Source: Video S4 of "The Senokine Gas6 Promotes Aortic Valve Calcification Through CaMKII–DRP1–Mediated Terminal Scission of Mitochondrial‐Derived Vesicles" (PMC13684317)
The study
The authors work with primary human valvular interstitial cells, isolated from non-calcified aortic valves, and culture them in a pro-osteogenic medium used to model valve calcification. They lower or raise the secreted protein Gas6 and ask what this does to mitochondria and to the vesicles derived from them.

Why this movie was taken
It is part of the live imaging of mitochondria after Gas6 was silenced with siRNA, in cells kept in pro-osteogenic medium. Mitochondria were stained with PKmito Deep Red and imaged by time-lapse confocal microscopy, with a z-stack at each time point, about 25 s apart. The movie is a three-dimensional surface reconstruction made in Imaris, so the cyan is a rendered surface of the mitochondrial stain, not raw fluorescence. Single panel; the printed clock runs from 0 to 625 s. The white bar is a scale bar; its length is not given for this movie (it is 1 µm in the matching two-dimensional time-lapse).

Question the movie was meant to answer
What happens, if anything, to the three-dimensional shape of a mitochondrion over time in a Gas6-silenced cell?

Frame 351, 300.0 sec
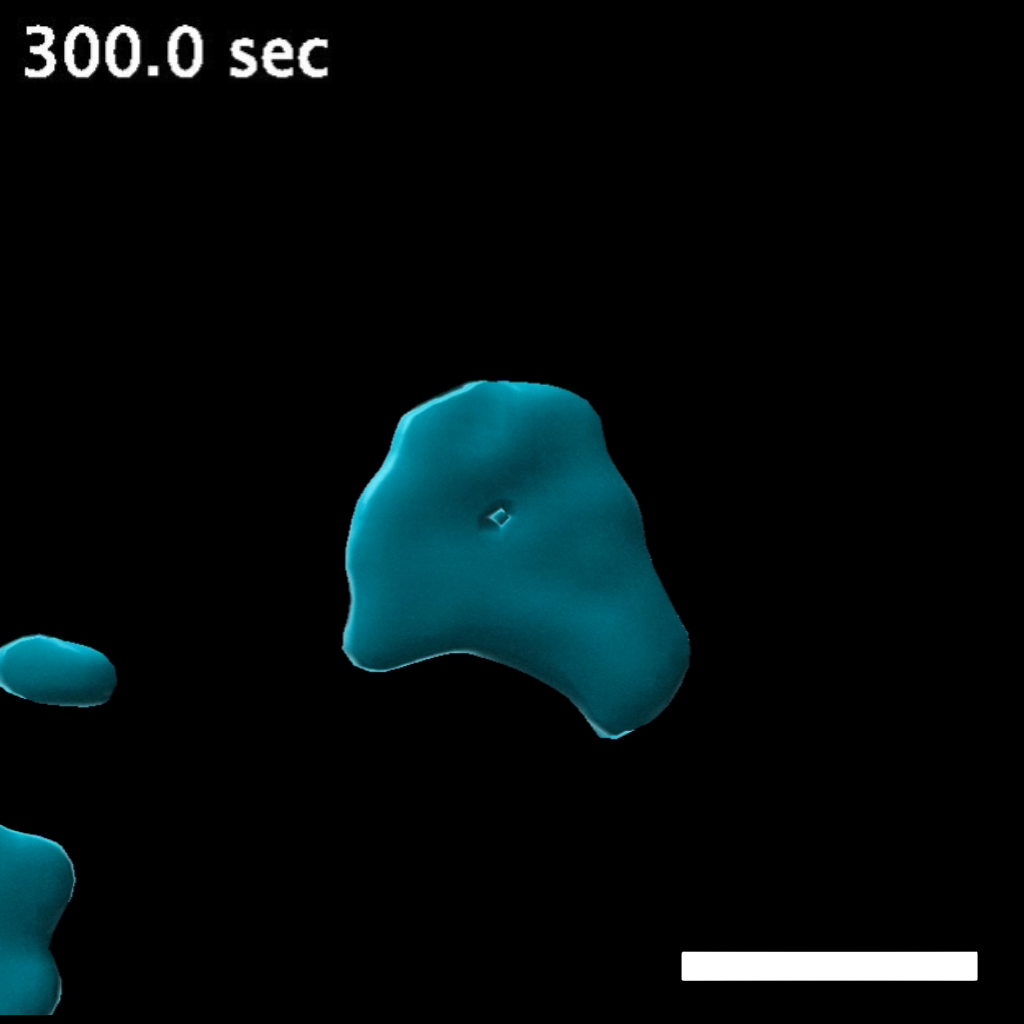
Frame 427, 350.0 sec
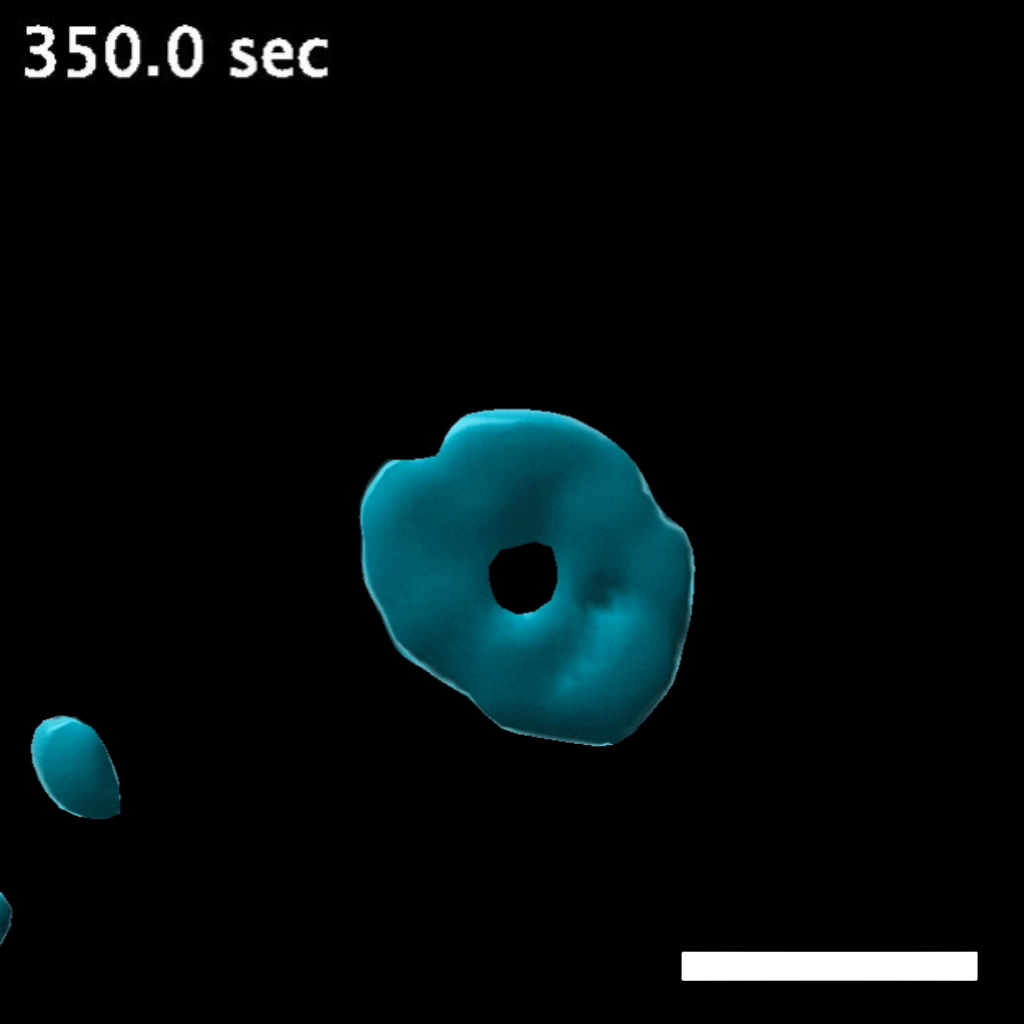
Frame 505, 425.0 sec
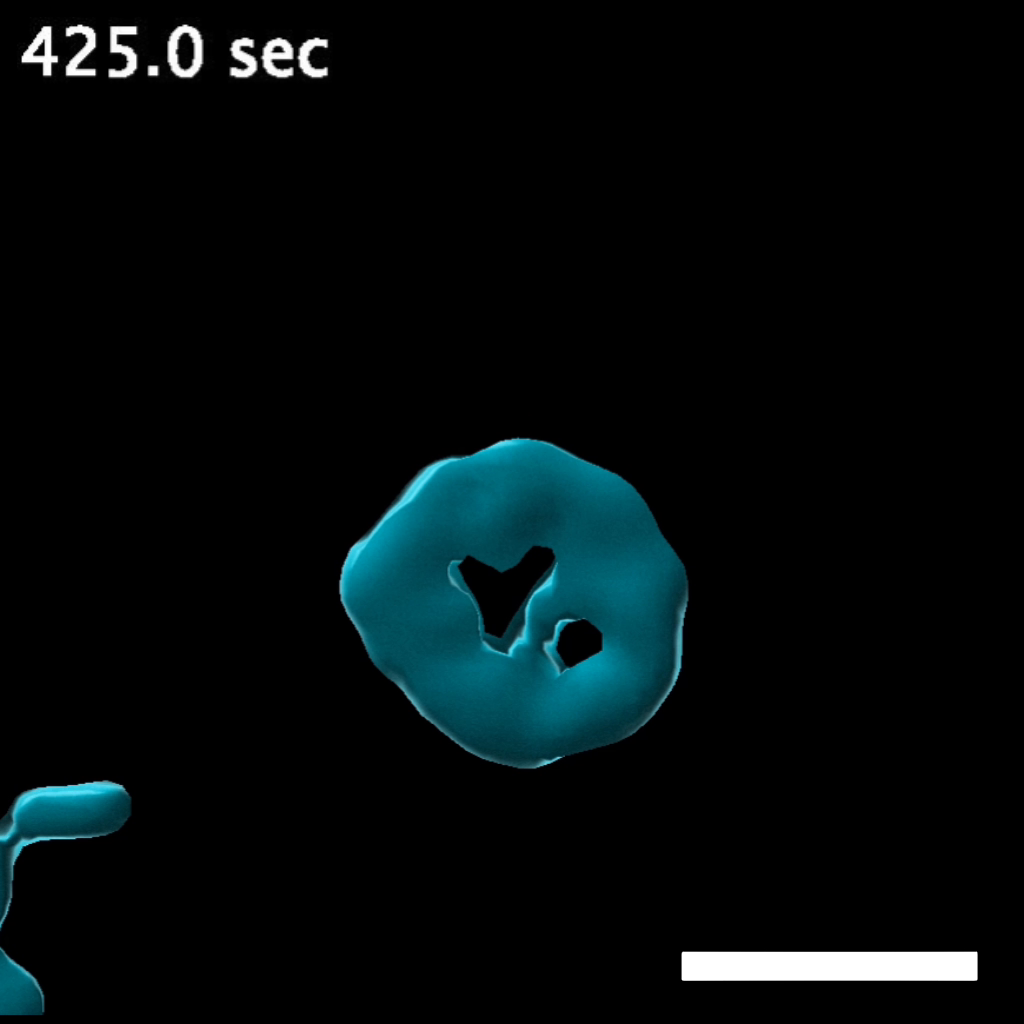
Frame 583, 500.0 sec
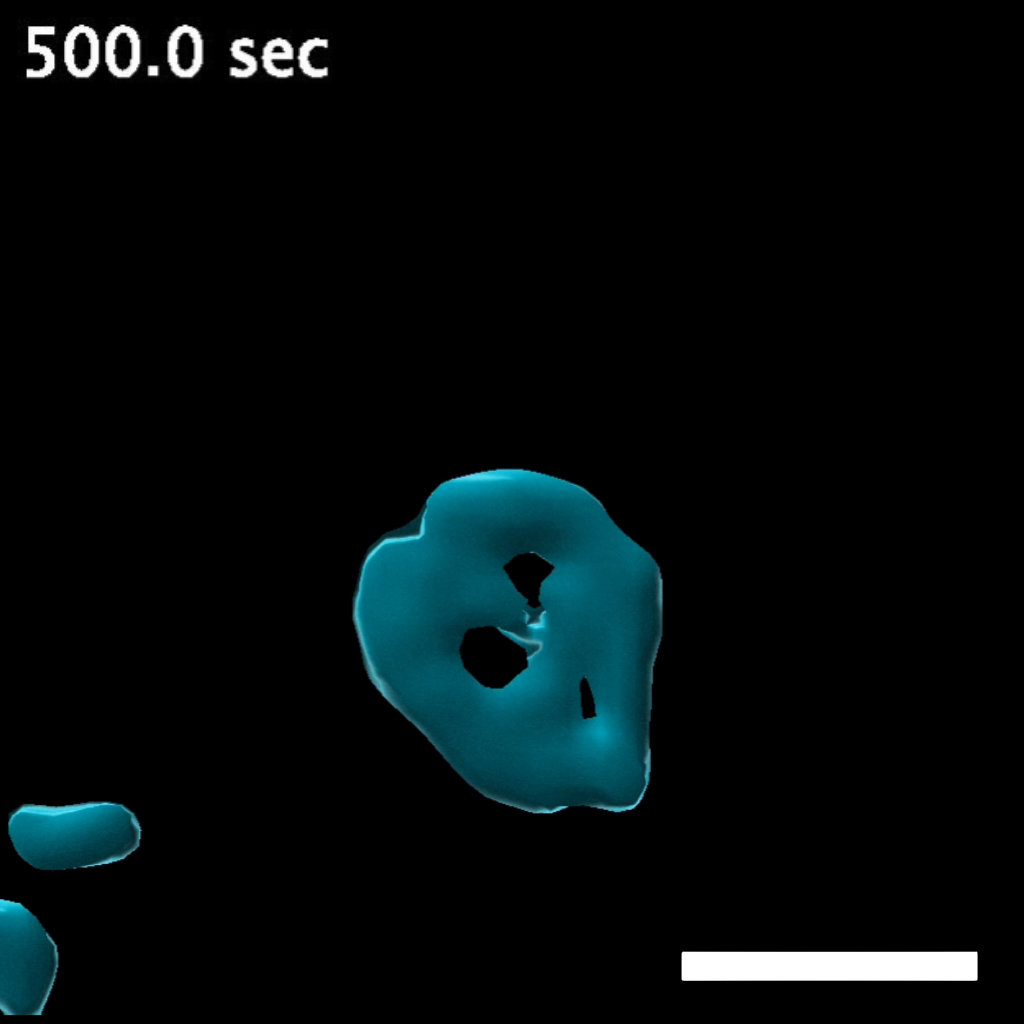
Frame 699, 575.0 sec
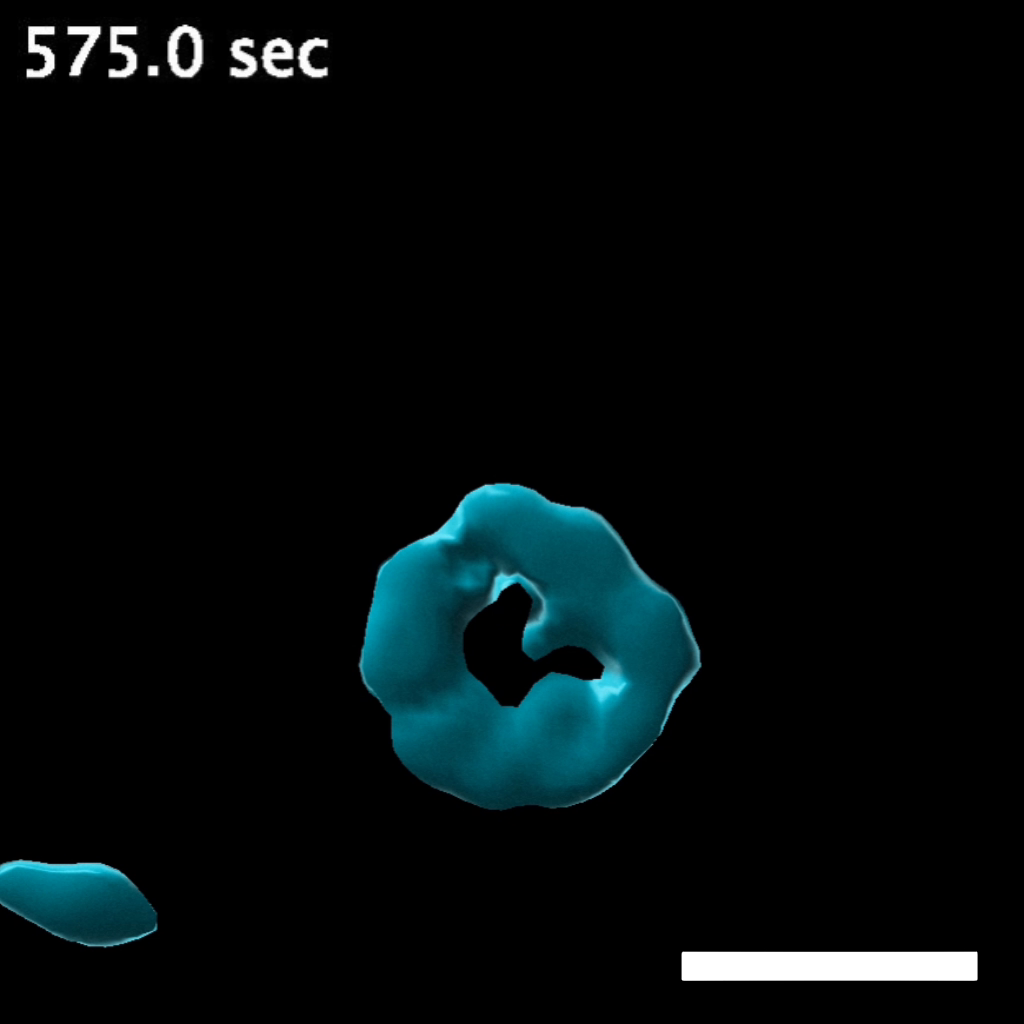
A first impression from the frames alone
The ring's weak site is not where the two arm ends would be expected to meet. Seen: at 300 s the two former arm ends still appear as separate corners on the side opposite the crown, with a concave edge between them. The weak site appears elsewhere, on the crown's free-arm shoulder. It is a slight shoulder at 300 s, a step at 325 s and a notch at 350 s. It is smoothed by 425 s, then returns as a step at 500 s and a bay at 525 s at nearly the same place. This sits badly with a simple seam from end-to-end joining. Inference: (a) it is the old slim stretch next to the crown, visible on the free arm at 225 s, now a thin part of the ring; (b) one arm curled so far that its tip laps onto the crown, giving a tip-to-side join; (c) it is a stalled or reversible fission site inherited from the tubule. In (a) and (c), the true end join would lie elsewhere and could be sound.

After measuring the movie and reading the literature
Mitochondrial ring is weak beside its bend
In one filmed event, a rod-shaped mitochondrion became a ring whose dimmest, thinnest-looking spots lay on either side of the original bend, while the side where its two ends were expected to meet was the brightest.

This is one mitochondrion in one Gas6-silenced valve cell, and the decisive test, following membrane through closure, cannot be run on these movies.

The mitochondrion bends into a Λ and becomes a ring. The first reader noticed that the ring is weak beside its crown, away from where its two ends were expected to join. That is real. The rendered movie has only 20 samples and a stretched clock. Video S3 shows the same event as dye signal; silhouettes match S4 samples to S3 frames 5-24, 17 of 20 directly. In S4 the left crown shoulder has the deepest indentation in 7 of 10 samples, one of them trivial; in 3 it is elsewhere. In S3 the ring's dimmest point is there in 8 of 12 frames, and on the opposite shoulder in the other 4. At 425 s the dye is dim although the surface looks smooth. Dye vanishes there in some frames, but the matching surface is continuous, so a cut is not shown.

So both crown shoulders are weak, and the side opposite the crown is brightest, about twice the median.

In S3 frame 12, just before closure, the crown sits between two waists 0.77 µm apart. The weak shoulders are about 0.73 µm apart along the ring, and measuring back from them puts both ends opposite the crown. Tubule length roughly equals ring circumference, which leaves little room for a lapped tip. The best single reading is that old thin stretches were carried into the ring: 35%.

Several results go against it. The spacing match was picked afterwards from one frame; frames 11 and 13 give 0.88 and 1.07 µm. The left waist swells just before closure, then the image saturates. Whole-profile mapping agrees in 4 of 7 frames and disagrees in 3. Dim sectors also persist in 2 of 2 other rings measured (S5, S9), so they may be common to rings.

A serious rival is that no ends joined: a pit appears inside a bell while the arm ends are still apart, the tubule shortens, and the dye fades, much as in uncoupled mitochondria. Pearling is another; red-dye imaging induces it in fibroblasts. A purely optical cause is less likely.

The passages read in the paper report curling, self-fusion and donut counts, with no weak site. Fig 4D,E could not be viewed. Constrictions and ring formation are each known; only their relative position here is new, and no Gas6 or fission role is shown. Unsaturated z-stacks around closure with one arm photoactivated would decide it.

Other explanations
1. Cup or indented spheroid with no end join, about 25%. FOR: length falls 3.3 to 2.5 um before closure; at S3 frame 14 a dim pit (0.31 of rim) lies inside a bell while the arm ends are still separate corners; in S4 the hole opens from a pit in a sheet; rim dye falls from 255 (saturated) to 68-110 in frames 20-26 apart from 118 at frame 20. PMC5762872 shows this in uncoupled mitochondria. AGAINST: lumen/rim is 0 from frame 16 and S4 shows through-holes, but both depend on a display or surface threshold. Arms touching side to side in an A shape would also give an early pit.
2. New pearling or hinge thinning, position fixed by ring shape, about 22%. FOR: three humps (85, 180, 285 deg), depth fluctuates. AGAINST: waist spacing before closure in frame 12.
3. Optical: shoulders at another depth, about 8%. FOR: ring dye is low in S3 frames 21, 23, 25, when the site gaps. AGAINST: same angle in non-gapped frames and in the z-stack surface; ring signal does not track a neighbouring object (rho 0.05, p 0.88), a weak control because that object moves in and out of the box.
4. (b) Tip lapped onto the crown, about 5%: a left-arm loop cannot supply the 2.6 um circumference, and the second weak shoulder is unexplained.
5. (c) Stalled fission site, about 5% as a separate cause: no Drp1 or ER marker; cannot be separated from (a).

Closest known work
Nearest opened: PMC5762872 (passages): CCCP-treated tubules shorten into ring-looking indented spheroids without fusion or fission; only 1% perforated. Same: shortening, ring look, fast. Differs: uncoupler; no persistent thin site related to an earlier waist in the passages read.
PMC11853634 (opened, passages): laser- and red-dye-dependent, reversible pearl-necklace constrictions in fibroblasts with reduced fission. Same: fluctuating constrictions without severing, laser scanning of a mitochondrial dye. Differs: not rings; other dyes.
PMC13627768 (opened, passages): review of reversible pearling with a continuous contour; no ring in the passages read.
PMC10624822 (opened, passages): donuts form by autofusion or interfusion and need fusion; no weak site in the passages read.
PMC12215465 (abstract only): stable Dnm1-dependent constrictions in yeast tubules; not rings.
Left as new: only the position of weak sectors in a ring relative to the bend and waists of the tubule it came from, in 1 event. Not found in 10 title/abstract searches, which cannot exclude it in full texts.

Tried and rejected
IoU matching without scale failed; repeated with scale and shift. Whole-profile mapping of tubule onto ring was mixed, 4 of 7 for and 3 of 7 against, and counts against certainty. Radial ring width in S4 did not single out the notch because of holes and internal bridges. Fading of the whole ring was rejected as the cause of the site's position, since profiles are normalised per frame. A link to Gas6 is untestable: no siCtrl ring-formation movie exists, and dim sectors also persist in S5 (control) and S9. Could not be run: raw z-stack centreline tracing, photoactivation of one arm, Drp1/ER imaging, focal-plane test.

